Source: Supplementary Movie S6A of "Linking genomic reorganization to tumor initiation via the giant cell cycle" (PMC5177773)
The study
The authors treat human ovarian cancer cell lines overnight (16–18 h) with the microtubule drug paclitaxel (500 nM), return them to regular medium, and follow the surviving polyploid giant cancer cells for up to 31 days by live imaging and other methods.

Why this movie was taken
It is one of a set of single-cell recordings of giant cells after treatment. The cells are Hey ovarian cancer cells. Red is histone H2B-mCherry (called RFP in the supplement), marking chromatin and nuclei; green is α-tubulin-EGFP, marking microtubules and any spindle. The paper describes the starting subject as one giant cell with two nuclei. Single panel, fluorescence time-lapse with both colours overlaid. Recording began on day 19; one image every 10 min for 17 h in total. There is no printed clock, and each image is repeated several times in the file. Scale bar 50 µm.

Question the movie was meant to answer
What happens over time to the nuclei, the tubulin and the outline of a paclitaxel-surviving giant cell, and is a spindle seen during any change?

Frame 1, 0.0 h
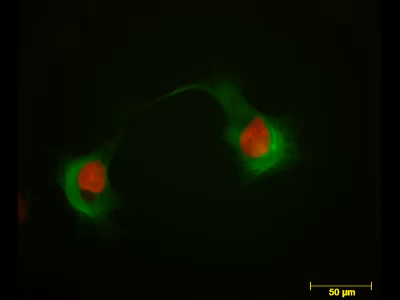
Two large interphase-like nuclei sit in separate cell bodies joined by a thin strand, so this giant cell, described in the paper as one cell with two nuclei, is already drawn out into a dumbbell. Normally, a cell condenses its chromosomes, separates them on a bipolar microtubule spindle, then cleaves between the two sets. Paclitaxel stabilises microtubules and disrupts that spindle; cells can slip out of mitosis undivided and become polyploid. The movie asks whether such a survivor, 19 days on, can part its nuclei and cytoplasm, and whether a spindle is involved.

The H2B signal fills smooth-edged nuclei roughly 22–32 µm across, without condensed chromosomes. α-Tubulin forms perinuclear arrays with fibres fanning outward, and no spindle is visible. A bright tubulin focus beside one nucleus is probably a microtubule-organising centre. The other nucleus abuts a dim, tubulin-poor compartment with weak H2B signal, perhaps a chromatin-poor lobe or a vacuole.

The strand contains tubulin, broad near one body and faint toward the other, with no obvious midbody. The two bodies may be crawling apart and stretching shared cytoplasm, but one frame cannot show whether that cytoplasm is still continuous, or distinguish this from an old cytokinetic bridge or contact between two cells.

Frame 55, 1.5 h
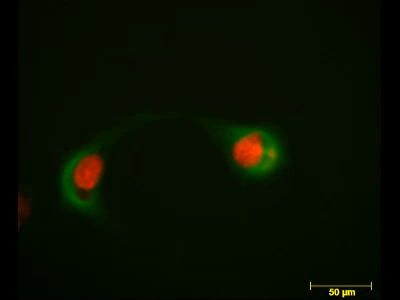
Extra chromatin is showing beside the right-hand nucleus while the giant cell draws in its connection. An H2B-positive projection roughly 10 µm long juts from that nucleus at 0.2–0.5 h. It overlaps the nucleus again by 0.8–1.2 h, then lies outside it across a dark gap by 1.5 h, against the presumed microtubule-organising centre. It could be a nuclear bud, a micronucleus, or a small cell lying over or inside this body.

The strand shortens from a high arch toward a straighter path, and the broad cytoplasm at its right-hand base narrows to a taper, probably because cortical tension reels in weakly attached cytoplasm. The right-hand body also loses its fibrous fringe and rounds up, which softer focus at 1.5 h exaggerates. The nuclei stay about 128–138 µm apart, so my earlier suggestion of bodies crawling apart is not supported here.

Both main nuclei remain intact and uncondensed, and α-tubulin stays perinuclear with no spindle, so the rounding is not evidence of mitosis. The other nucleus keeps its dim compartment. Strand severing is not shown.

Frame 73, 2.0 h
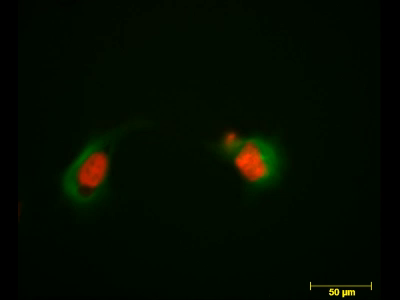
A separate H2B-positive body now stands beside the right-hand nucleus as the connection between the two bodies thins. Roughly 10 µm across, it appears on the partner-facing side by 2.0 h, about 23 µm from the nuclear centre, with tubulin signal around it; nothing stood there at 1.9 h. The patch on the nucleus's far side shrinks but still leaves a corner there, so this may be a second object rather than the same one relocated. A nuclear bud, or a small cell emerging from above or within the body, would both fit; the moment of detachment falls between images.

The strand keeps its arch and tapered base to 1.8 h, then draws down to a fine thread beyond a small swelling at 1.9 h. At 2.0 h a tapering stub remains on the left-hand body, and about 40 µm of the path shows no tubulin. A single image cannot separate a break from a thread too thin or out of focus to detect. The nuclei remain about 130 µm apart, so their separation did not increase as the strand thinned. Neither main nucleus condenses, and no spindle forms.

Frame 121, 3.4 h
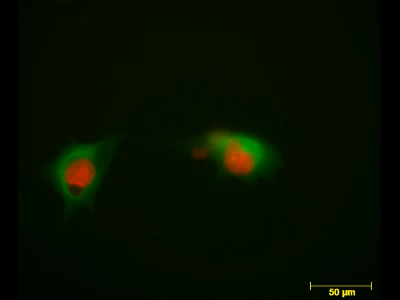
The right-hand body now carries several small H2B-positive bodies while both large parts settle into separately spread, interphase-like shapes. From 2.4 h a second, paler body shows on the partner-facing side and a small nub on the far side, so this is not one object changing place. The brighter body has its own rounded tubulin outline at 2.4–2.5 h. It is often blurred while the nucleus beside it is sharp, so it probably lies at another height, as a small cell riding on the giant one would. Budding from the nucleus is the alternative; giant cells in other work release small cells by nuclear budding (PMC11394378).

Tubulin reaches from the right-hand body toward the left-hand stub at 2.2–2.5 h, so the connection persists past the 2.0 h gap. The link then lies straighter, and by 3.4 h both ends are short tapers with roughly 45 µm between them showing little tubulin. Membrane continuity remains unresolved.

Both large bodies put out pointed processes, so the earlier rounding was reversible, probably through renewed adhesion and protrusion. The nuclei stay about 130 µm apart, giving no sign that separation stretches the link. Neither condenses, and no spindle forms.

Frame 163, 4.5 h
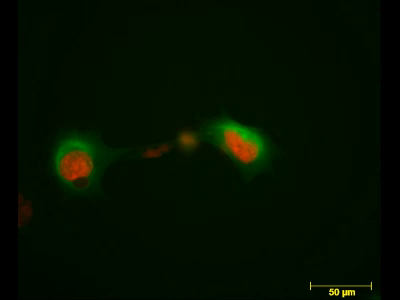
Small H2B-positive bodies are leaving the right-hand part of the giant cell along the path of the strand. Both move away from the nucleus, slowly at first, then faster after 4.2 h, by roughly 35 and 25 µm. The leading one stretches into a ragged, lobed shape; the paler one rounds up, overlaps tubulin signal and stays out of focus while the nucleus is sharp. As they go, H2B signal around the right-hand nucleus falls by about an eighth relative to the left-hand one, so chromatin that already lay there is being carried off. Budded nuclei or small cells crawling off along the strand fit this; debris dragged by the strand is less likely but possible.

The two large bodies remain linked, or have touched again. From 3.9 h tubulin traces a faint strand from the left-hand body toward these bodies, so the 3.4 h gap was probably not a lasting break. The nuclei close from about 130 to 123 µm by 3.9 h, then return to 136 µm by 4.5 h, so bodies pulling apart cannot explain the early departure.

The right-hand nucleus lengthens and curves around its tubulin mass, probably through cytoskeletal reshaping. Neither nucleus condenses, and no spindle forms.

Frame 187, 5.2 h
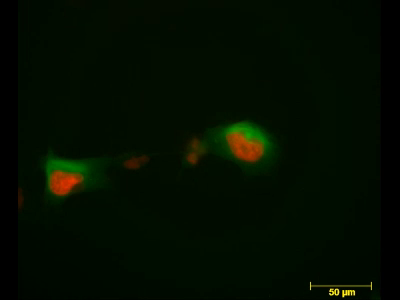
The left-hand body is now crawling away, so the giant cell's two parts are separating by interphase movement. Its nucleus shifts about 17 µm while the right-hand one moves only about 3 µm, widening the gap from roughly 137 to 150 µm. The crawling-apart idea that I set aside at 1.5 h therefore fits this interval. The elongated H2B-positive body travels a similar distance with the left-hand body, and a fine tubulin thread past it straightens toward the right-hand body, suggesting a taut link. Cytoplasmic continuity is still unproven.

The left-hand nucleus stays round until 5.0 h, then becomes a smaller-looking teardrop, notched at its dim compartment, as its curved α-tubulin cap straightens into a band along the strand. Tension or cytoskeletal squeezing probably deforms it. No condensed chromosomes or spindle appear in either main nucleus.

The paler H2B-positive body resolves into at least two pieces from 4.9 h, partly through sharper focus; several small nuclei or fragmented chromatin are both possible. A new out-of-focus H2B haze appears at 5.0–5.2 h against the right-hand nucleus, where its outline dips toward the tubulin mass, probably another body still lying over or inside that part.

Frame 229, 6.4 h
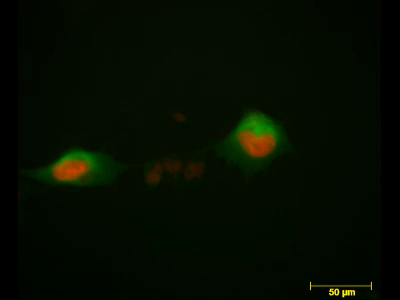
The bodies that left the right-hand nucleus now settle as small, flat, interphase-like cells while the two giant parts re-spread, still tethered. Between 5.5 and 6.4 h the H2B-positive pieces come into focus as three smooth-edged groups of two or three lobes, with dark nucleolus-like holes and faint tubulin around them. Apoptotic chromatin would look compact and fragmented, so small multilobed or multinucleated cells are likelier. Together they hold roughly a fifth to a quarter of the right-hand nucleus's H2B signal. A fourth, thin piece drifts about 25 µm away.

The nuclei are 150 µm apart at 5.2 h, reach about 157 µm by 5.6 h and then plateau. The left-hand body becomes spindle-shaped, and its nucleus relaxes from a teardrop to a smooth oval, so the squeezing was reversible. From 6.0 h a fine tubulin thread can be followed most of the way between the bodies, past the small cells; continuous membrane is still unproven.

The right-hand nucleus stays bean-shaped, its notch facing both the tubulin mass and the hidden H2B haze. In cell-in-cell structures an engulfed cell can dent its host's nucleus and later escape (PMC8534218), so release of inner cells competes with budding here. Neither main nucleus condenses, and no spindle forms.

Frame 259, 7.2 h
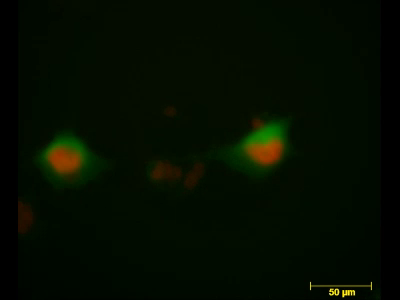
The right-hand part of the giant cell frees another small H2B-positive body as the two parts separate again. The blurred body over its tubulin mass sharpens and lies outside it by 6.9–7.1 h, about 18 µm from the nuclear centre. A fainter haze stays in the nucleus's notch at 7.1 h, so more chromatin may still lie hidden there. Bud or small cell remain the alternatives; the release happens without a spindle.

Both parts move: the nuclei hold about 154–157 µm apart until 6.7 h, then reach about 165 µm by 7.2 h. The left-hand body loses its outward process by 6.8 h, then forms a short peak on another side as its nucleus rounds, which suggests repolarisation. The right-hand body draws out between a taper facing its partner and a new pointed tip on the far side. A thread remains faintly visible at 7.1 h; its loss at 7.2 h coincides with softer focus, so severing is not shown.

The small cells stay mid-gap while the giant parts leave them, so neither part is towing them. A dim, mottled H2B-positive object comes back into view beside the left-hand body, probably a neighbouring nucleus. Both main nuclei stay uncondensed under curved tubulin arrays, so this separation still looks like interphase motility.

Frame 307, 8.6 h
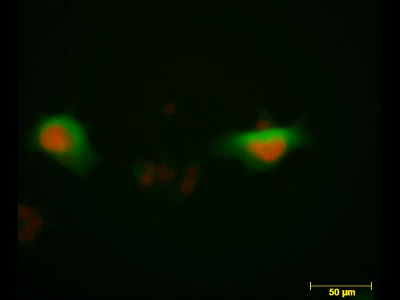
The two parts are still separating by interphase movement, and their link is fading further. A fine tubulin thread spans the gap again at 7.5 h, so its loss at 7.2 h was a focus effect. From 7.9 h I can follow only tapers and short threads reaching toward the mid-gap cells, and by 8.6 h the left-hand body's has become a broad, blunt tail. That suggests released or redirected tension, but 8.6 h is soft in focus, so severing remains unproven.

The left-hand body does most of the moving: its nucleus travels nearly 20 µm, largely sideways, and the nuclei end about 174 µm apart, up from 165. Its α-tubulin cap extends down the partner-facing side, leaving the nucleus off-centre toward the outer edge. The right-hand tubulin array spreads into a band along the notch of its nucleus. Both nuclei show mottled, uncondensed chromatin when in focus, with no spindle.

The mid-gap bodies are now recognisable as separate small cells: they spread apart, each with a two- or three-lobed nucleus, and the one nearest the left-hand body has a clear tubulin-filled cytoplasm. The body freed beside the right-hand part also shows a small tubulin outline with a bright focus, perhaps a centrosome. The object at the left-hand edge is a rosette of lobes, probably another giant cell's nucleus.

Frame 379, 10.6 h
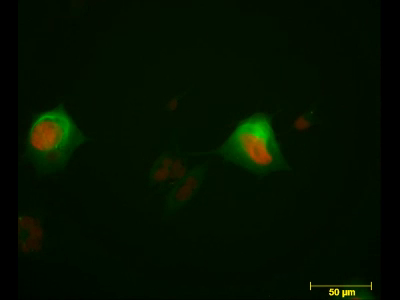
The two parts have stopped separating and are now re-spreading and repolarising in place: their nuclei stay about 172–178 µm apart. The left-hand body withdraws its tail by 9.3 h, then regrows a fine taper toward its partner by 9.9–10.3 h. The right-hand body keeps sending out a thread, but at 10.6 h it reaches only the mid-gap cells, and about 80 µm beyond shows no tubulin. The link may be severed or undetectably thin.

The right-hand α-tubulin band compacts into a mass as its nucleus turns diagonally and bends around it. Faint out-of-focus H2B signal lies over that mass from about 9.7 h, so a further hidden body may press the nucleus as well as the microtubule array. Both main nuclei stay uncondensed, without a spindle.

The small cells behave as living cells. One in the gap spreads and elongates around its two-lobed nucleus, while the other two keep lobed nuclei with tubulin beside them. The one freed from the right-hand part crawls roughly 30 µm away, its nucleus at one end of a small tubulin-containing body with a bright focus. It had lain over the right-hand tubulin mass earlier, so it came from this part of the giant cell, whether by budding or by release of an inner or overlying cell.

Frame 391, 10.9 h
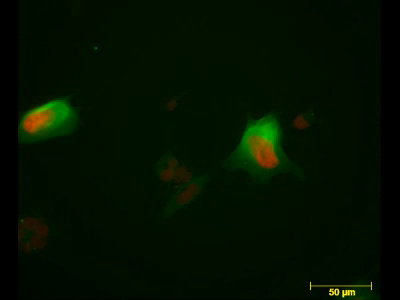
The left-hand body has resumed moving away, now faster and with no visible tether. Little changes until 10.7 h. Over the next two recorded steps its nucleus shifts about 14 µm, widening the gap between nuclei from about 173 to 186 µm. Its fine taper toward the partner goes, and its trailing cytoplasm draws up beneath the nucleus, which suggests rear adhesions released and cortical contraction pulled the body forward.

By 10.8 h the right-hand body's thread has also withdrawn into a short, broad process. Losing both ends as the gap widens favours separation, although no cut was captured.

The left-hand nucleus changes from round to a narrow oval, with its α-tubulin array gathered toward the partner-facing end, probably through squeezing as the body elongates. Its dim compartment, still faint at 10.8 h, is indistinct by 10.9 h, perhaps hidden by rotation. The right-hand nucleus unbends slightly. Both remain uncondensed, without a spindle, so this movement still looks like interphase motility.

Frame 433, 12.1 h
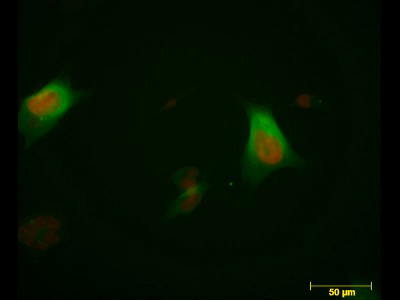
The left-hand body turns and re-spreads rather than steadily moving away, and no tether is visible. Its nucleus drifts back until the nuclei are about 179 µm apart at 11.6–11.8 h, then shifts away again, restoring about 187 µm by 12.1 h. No tubulin spans the gap, so this reversal probably reflects the body's own repolarisation rather than recoil of a link.

Its nucleus rounds as the cytoplasm spreads, then becomes oval again as the body draws out between two new tips, consistent with reversible squeezing. The dim compartment reappears beside tubulin foci, supporting rotation as the reason it vanished. The right-hand body withdraws its partner-facing point and becomes triangular around a rounder nucleus; a fine process touches the small cell it freed, and blurred H2B signal still lies over its tubulin mass. Neither main nucleus condenses, and no spindle forms.

In the gap, one of the three small cells rounds up. Flat and lobed at 10.9 h, it leaves focus at 11.1 h, and by 11.3 h it is compact, about twice as bright in H2B as its neighbours and strongly tubulin-positive. It then moves against the elongated cell and stays compact to 12.1 h. It may be entering mitosis, detaching or dying; no spindle or chromosome plate is resolved in it.

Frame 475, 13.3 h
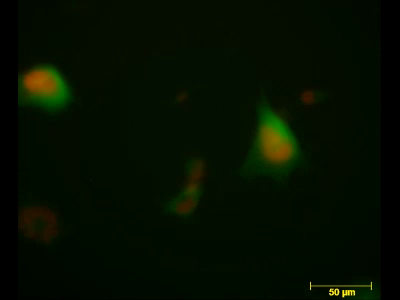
The two parts keep moving apart as independent interphase cells, with no tubulin link between them. Their nuclei stay about 187–190 µm apart until 12.5 h, then reach nearly 200 µm by 13.3 h. Most of the left-hand nucleus's roughly 17 µm shift is sideways to the line between them, so each body is probably steering itself rather than being pushed apart.

The left-hand body draws in its lower process and becomes compact, probably by rear retraction, while a short partner-facing point persists to at least 13.1 h. Its α-tubulin wraps the partner-facing side of an intact, mottled nucleus, so this compaction is not mitotic rounding. The right-hand body extends a side tail by 12.7 h, loses it by 13.1 h, and narrows its upper end to one tip above a broad base, suggesting repolarisation. Blurred H2B signal beside that narrowing end now sits about 21 µm from the nuclear centre, as a further small body comes clear of the tubulin mass. Neither main nucleus condenses, and no spindle forms; softer focus hides chromatin texture at 13.3 h.

The mid-gap cells stack into a chain with the compact, strongly H2B-positive one between the other two, still without a resolved spindle. The dim ring of lobes nearby is probably another giant cell's nucleus.

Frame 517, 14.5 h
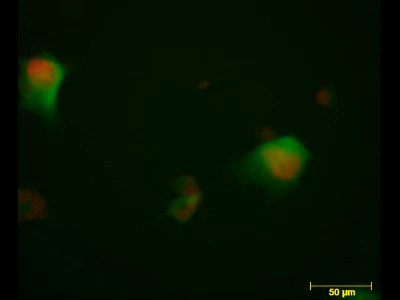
The right-hand part of the giant cell exposes a third small H2B-positive body, as both parts keep behaving as independently motile interphase cells without a tubulin link. The body comes into focus outside the right-hand tubulin array at 13.5–13.8 h, round and roughly 9–10 µm across, just as the array's long tip withdraws. It then stays close by. As before, budding or uncovering of a small cell already there are both possible.

The nuclei reach about 206 µm apart by 13.5 h, hold there, then end near 210 µm. This time the right-hand body does most of the moving, its nucleus shifting roughly 15 µm. It spreads into a star of short points and ends with a rounded α-tubulin cap and a diffuse, partner-facing skirt, probably testing adhesions before repolarising.

The left-hand body spreads below its nucleus and ends with a concave edge between two points, suggesting cortical tension between adhesions. Its mottled chromatin shows grooves overlapped by tubulin, probably indented by microtubule bundles. Neither main nucleus condenses, and no spindle forms.

The mid-gap cells fold closer around the compact one, and the lower extends a thin tubulin process by 14.5 h, which supports its being alive. The ring-shaped neighbour shifts about 17 µm, favouring a living cell.

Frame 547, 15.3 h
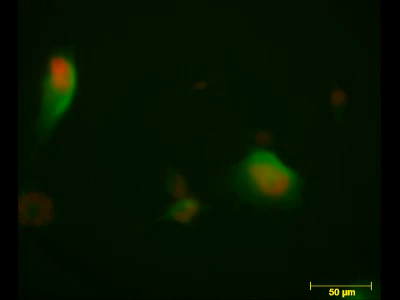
The two parts now move back toward each other, so their separation comes from each body's own changing course rather than a sustained pushing apart. No tubulin spans the gap, so a recoiling link is unlikely. The nuclei close from about 210 to 201 µm by 15.0 h, mainly through steady travel by the right-hand body, then to about 192 µm when the left-hand nucleus jumps roughly 11 µm in the last step.

The left-hand body loses its corner points and ends comet-shaped, its nucleus at one end and a long α-tubulin tail at the other, probably because adhesions released and cortical tension drew it in. Its nucleus, grooved at 15.0–15.2 h, narrows to an oval, consistent with squeezing or rotation. The right-hand body withdraws its side tip, and its tubulin cap shifts as its nucleus tilts; the small body it last exposed is left farther behind, now about 30 µm from the nuclear centre. Neither main nucleus condenses, and no spindle forms.

In the gap, the upper small cell tilts away while the compact, strongly H2B- and tubulin-positive one stays against the lower cell, which keeps its process. The ring-shaped neighbour shows lobes around a tubulin-containing centre, supporting a multilobed giant-cell nucleus.

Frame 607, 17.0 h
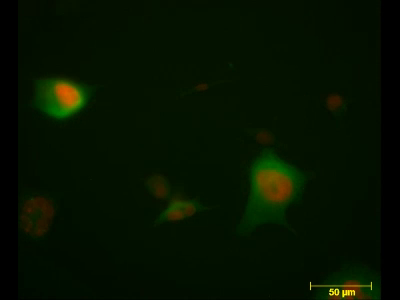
The recording ends with two independently motile interphase cells that wander without rejoining. Their nuclei close from about 192 to 178 µm by 16.4 h, then part again to about 185 µm, with no tubulin spanning the gap. The left-hand body swings its α-tubulin tail around and extends an opposite tip, then withdraws both by 17.0 h; its nucleus rounds before narrowing again. The right-hand body extends several points, then spreads a broad base with a concave edge, probably under tension between adhesions.

Neither main nucleus condenses, and no spindle forms. Over 17 h the dumbbell loses its tubulin link through interphase movement, which fits spindle-independent cytoplasmic separation. The large nuclei were already apart at the start, and initial membrane continuity and the final cut remain unproven.

The small bodies that came off the right-hand part persist as small cells. In the gap the upper cell pulls away, a smaller H2B-positive body lies between, and the lower cell stretches into a spindle shape with two H2B-positive lobes, then shortens. The thin cell above them keeps a process at each end, and the last-freed body stays near the right-hand part. Their survival argues against debris, but whether they budded from its nucleus or had lain on or in it is not shown.

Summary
The right-hand part of the giant cell gives off small H2B-positive bodies in at least three bouts, while the two large nucleated parts drift apart as interphase crawlers. At 0.0 h each part already has its own nucleus and perinuclear α-tubulin array, joined by a thin tubulin-containing strand. Chromatin juts from the right-hand nucleus at 0.2–0.5 h, separate bodies stand beside it from 2.0 h, and they leave along the strand by 4.5 h. By 6.4 h they have settled as three small cells with lobed nuclei plus one thin piece. A second body comes free at 6.9–7.1 h and a third at 13.5–13.8 h. The strand is intermittently traceable until about 7.5 h, and both partner-facing processes are withdrawn by 10.9 h. The main nuclei stay 123–138 µm apart until 4.5 h, reach about 174 µm by 8.6 h and 210 µm by 14.5 h, and end near 185 µm. Each part repeatedly protrudes, retracts and turns, probably through adhesion turnover and cortical contraction. Neither main nucleus visibly condenses.

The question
Partly answered. Both large nuclei persist, changing shape and position but never condensing, and their α-tubulin stays in interphase-like caps and bands. No spindle is seen at 10-minute sampling, although untreated Hey cells filmed with the same markers round up and condense unmistakably. The outline goes from a dumbbell (0.0 h) through a faint link (4.5 h) to two large bodies without a visible tubulin link (12.1 and 17.0 h), with small cells beside and between them. This fits spindle-independent cytoplasmic separation and spindle-independent release of small cells from the right-hand part. It does not show how the two large nuclei first parted. Detachment of each small body from the nucleus is not resolved, and without a membrane marker initial continuity and the final cut remain unproven; two touching cells pulling apart cannot be excluded.

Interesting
1. The small cells could be nuclear buds, as reported for other giant cells (PMC11394378), or cells that had lain on or inside the giant cell. The first group holds roughly a fifth to a quarter of the right-hand nucleus's H2B signal, and signal in that region falls as it leaves, so the chromatin was already there. Several bodies blur while the nucleus is sharp, and the nucleus is notched toward hidden ones, as hosts of engulfed cells can be (PMC8534218). Release from this part is fairly certain, origin in its nucleus is not. Photoconvert H2B in the giant nucleus beforehand, with a membrane label and fast z-stacks.

2. One small cell rounds up at 11.1–11.3 h, about doubles in H2B brightness and stays compact for hours against its neighbour. Mitotic arrest, detachment or dying would fit; no spindle or division is resolved. Follow it with a condensation marker, a caspase reporter and higher magnification.

3. The left-hand nucleus carries a dim, weakly H2B-positive compartment (0.0 and 4.5 h), indistinct at 10.9 h and back at 12.1 h. It could be a chromatin-poor lobe, a micronucleus, a vacuole or an inner cell; persistence to 4.5 h is fairly certain, identity is not. Test with lamin B1, DNA and lysosome labels, plus correlative electron microscopy.

